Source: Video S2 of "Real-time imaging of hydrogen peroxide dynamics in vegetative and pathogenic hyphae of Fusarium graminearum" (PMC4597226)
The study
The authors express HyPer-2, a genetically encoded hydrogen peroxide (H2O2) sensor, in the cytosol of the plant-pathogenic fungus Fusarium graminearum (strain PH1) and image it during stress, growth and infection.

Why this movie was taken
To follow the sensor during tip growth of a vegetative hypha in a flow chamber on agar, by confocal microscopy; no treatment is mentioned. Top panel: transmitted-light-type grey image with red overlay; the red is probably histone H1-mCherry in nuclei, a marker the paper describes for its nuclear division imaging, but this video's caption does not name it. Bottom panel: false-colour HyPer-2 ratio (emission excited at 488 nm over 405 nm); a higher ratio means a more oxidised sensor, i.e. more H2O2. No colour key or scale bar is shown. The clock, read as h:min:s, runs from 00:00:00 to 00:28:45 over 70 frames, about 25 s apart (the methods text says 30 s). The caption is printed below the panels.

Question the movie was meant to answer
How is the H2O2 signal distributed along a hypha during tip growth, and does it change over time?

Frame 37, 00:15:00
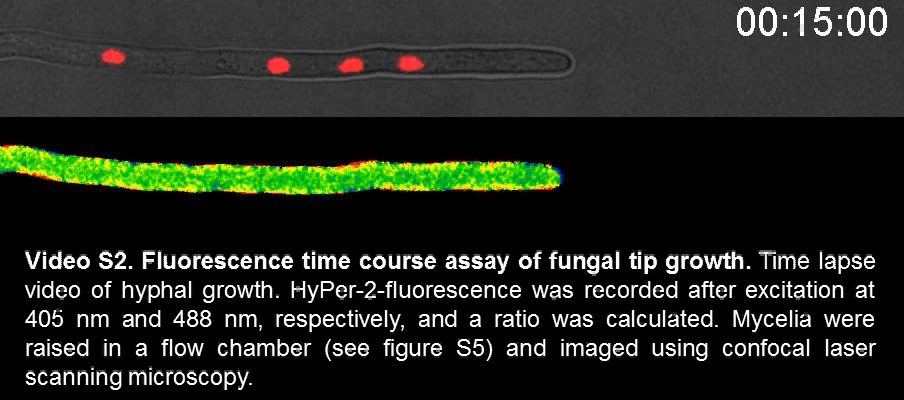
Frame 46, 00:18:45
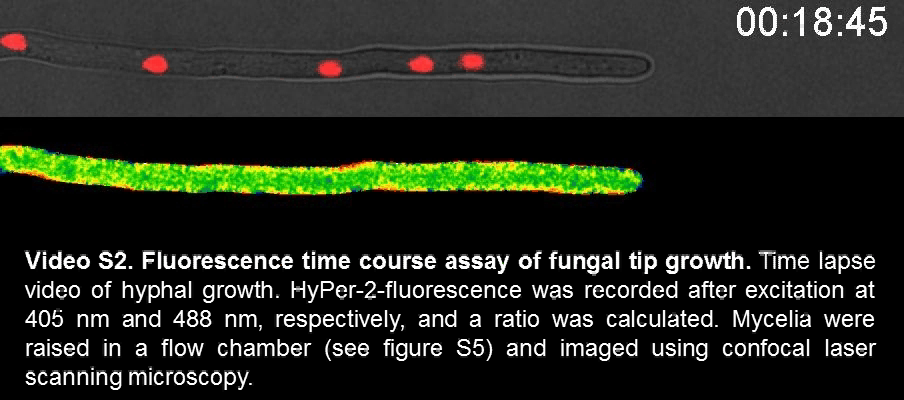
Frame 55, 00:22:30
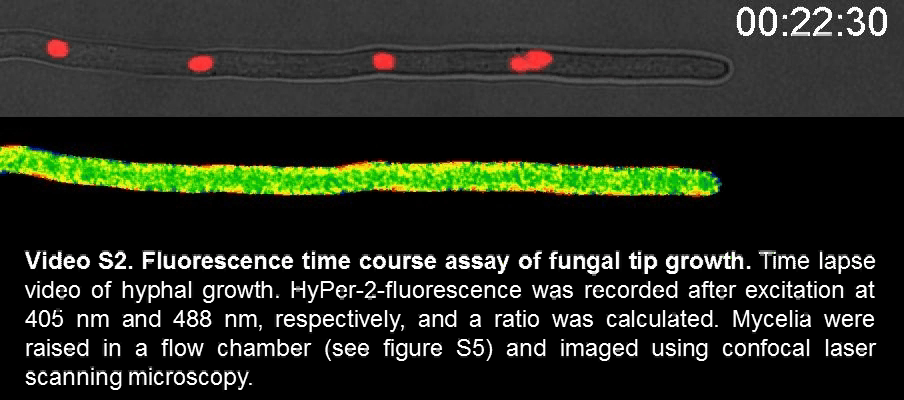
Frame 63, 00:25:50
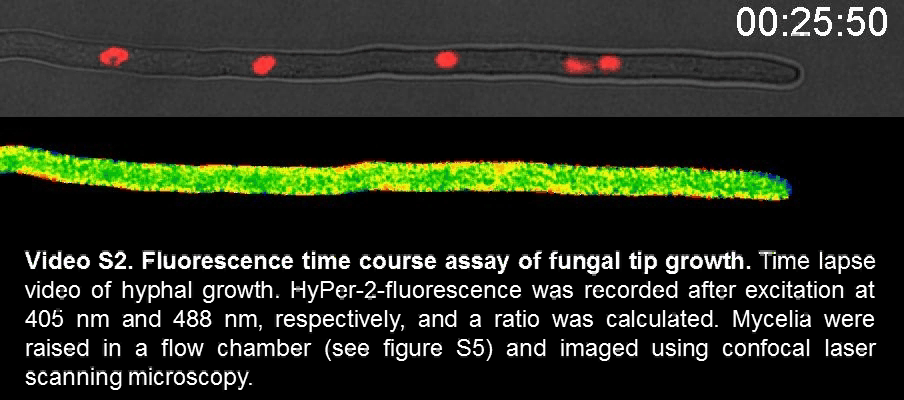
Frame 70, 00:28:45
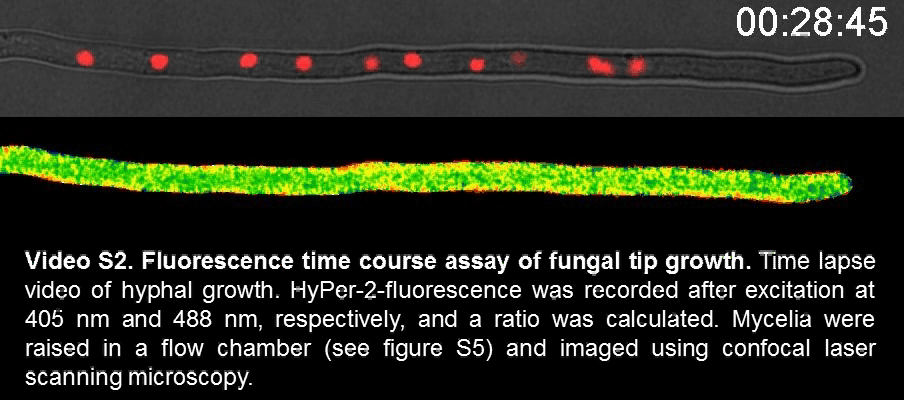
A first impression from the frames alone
Running and stalled nuclei coexist in one cytoplasm: daughters run at about three times tip speed toward nearly halted nuclei. From 00:26:15 to 00:28:45 the daughters of the fourth and fifth nuclei, and small nuclei entering from behind, run forward at similar high speeds. The still-undivided third nucleus just ahead moves slower than the tip, and the leader barely advances after 00:27:05. Flow in a tube of constant width cannot carry neighbours at such different speeds unless some are anchored. Motility therefore seems set by each nucleus's own cell-cycle state: held before and during mitosis, released just after. Cytoplasmic microtubules are known to be remodelled at mitosis in filamentous fungi; the link here is inference.

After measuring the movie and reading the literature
New daughter nuclei race toward stalled front nuclei
In one growing Fusarium hypha, the four daughters of two nuclear divisions ran forward at about three times the speed of the tip while the two foremost nuclei, not yet divided, stood almost still and were left behind by the tip.

What could not be tested comes first. Microtubules and motors are not imaged, flow around the fast nuclei could not be measured, the two front nuclei were not recorded dividing, and there is one hypha only: Video S3 is a crop of this same event.

Near the end of the movie, division sweeps through a Fusarium tip from rear to front: the fifth nucleus by frame 64, the fourth by 66, the third by 69. Before this, nuclei crept forward at a median 7.4 px per frame, just under the tip's 8-9. The daughters of nuclei five and four then run: 4 of 4 average 25-28 px per frame, about three times tip speed, and one small nucleus entering from behind does likewise. Over frames 66-70 the two foremost nuclei advance 0.9 and 0.2 px per frame. Walls shift by at most 0.1 px, the tip grows steadily and no frame is repeated. The contrast is real.

Several measurements narrow the reader's interpretation. The third nucleus is not stalled; 6.4 px per frame is ordinary creep, and it divides before the end. Its rear daughter had not moved by the last frame, and the fifth nucleus's rear daughter waited two frames. Slowing just before anaphase is outside the normal range in only 1 of 3 dividing nuclei. The front pair's longer stall may therefore be mitotic, as the wave's timing suggests, or set by position.

The reader named a refuting test: passive particles moving at the daughters' speed. One dark granule near the front moves 8.7 px per frame, the tip's speed, and passes the stalled second nucleus. Material there moves on while the nucleus stays, but this is one granule, beside the wall, of unknown nature.

By inference, growth needs average flow of only about tip speed, so three times that suggests pulling. Rear daughters also run forward and sister gaps stop widening, so spindle elongation is not enough. I put active post-mitotic transport at about 75%, and holding of the front pair by its cycle state at about 55%.

The source paper discusses divisions only for their lack of H2O2 change. Figure S8 shows the first divisions without comment on motion; Figure S7 omits the nuclei. The nearest opened paper, on Schizophyllum, already describes fast nuclear movement at telophase. What remains is a measured Fusarium case in which both sisters run forward toward stalled, undivided nuclei: a new example of a known behaviour.

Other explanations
1. Fast stream carrying daughters past anchored nuclei, about 10%. Against: 1 of 1 wall-side granule near the front moves at tip speed; N3 is not swept along; 3x exceeds growth-driven flux. For: flow around the daughters is unmeasured, and a wall-side granule would under-report centre flow.

2. Anaphase/telophase separation only, about 5%. It contributes in the first 1-2 frames (N5 rear still while front goes 32 px; N3 rear still while front goes 30 px), but rear daughters of N5 and N4 then also run.

3. For the stall only: position or spacing rather than cell cycle, about 30%. For: the pair stalls undivided, longer than any other nucleus, and the leader-tip gap had already drifted from about 126 px (f1) to about 182 px (f50). Against: the gap grew another 30 px in four frames (185 to 215, f66-70), faster than before.

4. Imaging stress or focus change, about 2%: tip speed and walls are unchanged.

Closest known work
Nearest opened: PMC8950801 (review, Schizophyllum commune): 'At telophase, nuclear division is associated with fast nuclear movement', following microtubule tracks, in monokaryotic and dikaryotic hyphae. Same: fast movement just after division. Left as new: in one F. graminearum syncytial tip, both sisters run the same way (forward) while undivided nuclei ahead stall in the same cytoplasm.

PMC10671879 (opened): S. commune telophase movement; sisters go opposite ways.
PMC6775453 (opened): Phytophthora nuclei with different rates in one segment, active versus passive, anchoring against flow; not tied to mitotic state in the passages read.
PMC4492595 (opened): Aspergillus nuclear movement stopped by benomyl.
PMC4767323 (opened): Candida sister migration after division.
PMC12456952 (opened): synchronous division in A. oryzae.
PMC3869923 (opened) and PMC12584667 (opened): nothing bearing on this.
PMC2794216 and PMC5328623: not available. Post-mitotic nuclear migration in Nectria/Fusarium solani and parasynchronous mitosis in Aspergillus are recalled from memory, not found by search; leads only, but they make general novelty unlikely.

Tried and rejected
Stage drift, repeated frames, time jumps: rejected. Texture cross-correlation for bulk flow: uninformative, weak peaks near zero to 7 px, no positive control. Video S3 as replicate: rejected, same event. Movie start as a second post-mitotic run: nuclei at f1-5 are small (mostly 310-360 px area) and dim and advance near 8 px/frame apart from one 19 px step, so cannot tell; if they were young nuclei this would count against a long-lasting run. Absolute speeds: rejected, scale bars and clocks conflict. 'Third nucleus held before mitosis': not supported, its 6.4 px/frame is within ordinary creep. My earlier statement that the leader kept pace with the tip before the stall was wrong: the gap had been widening slowly.

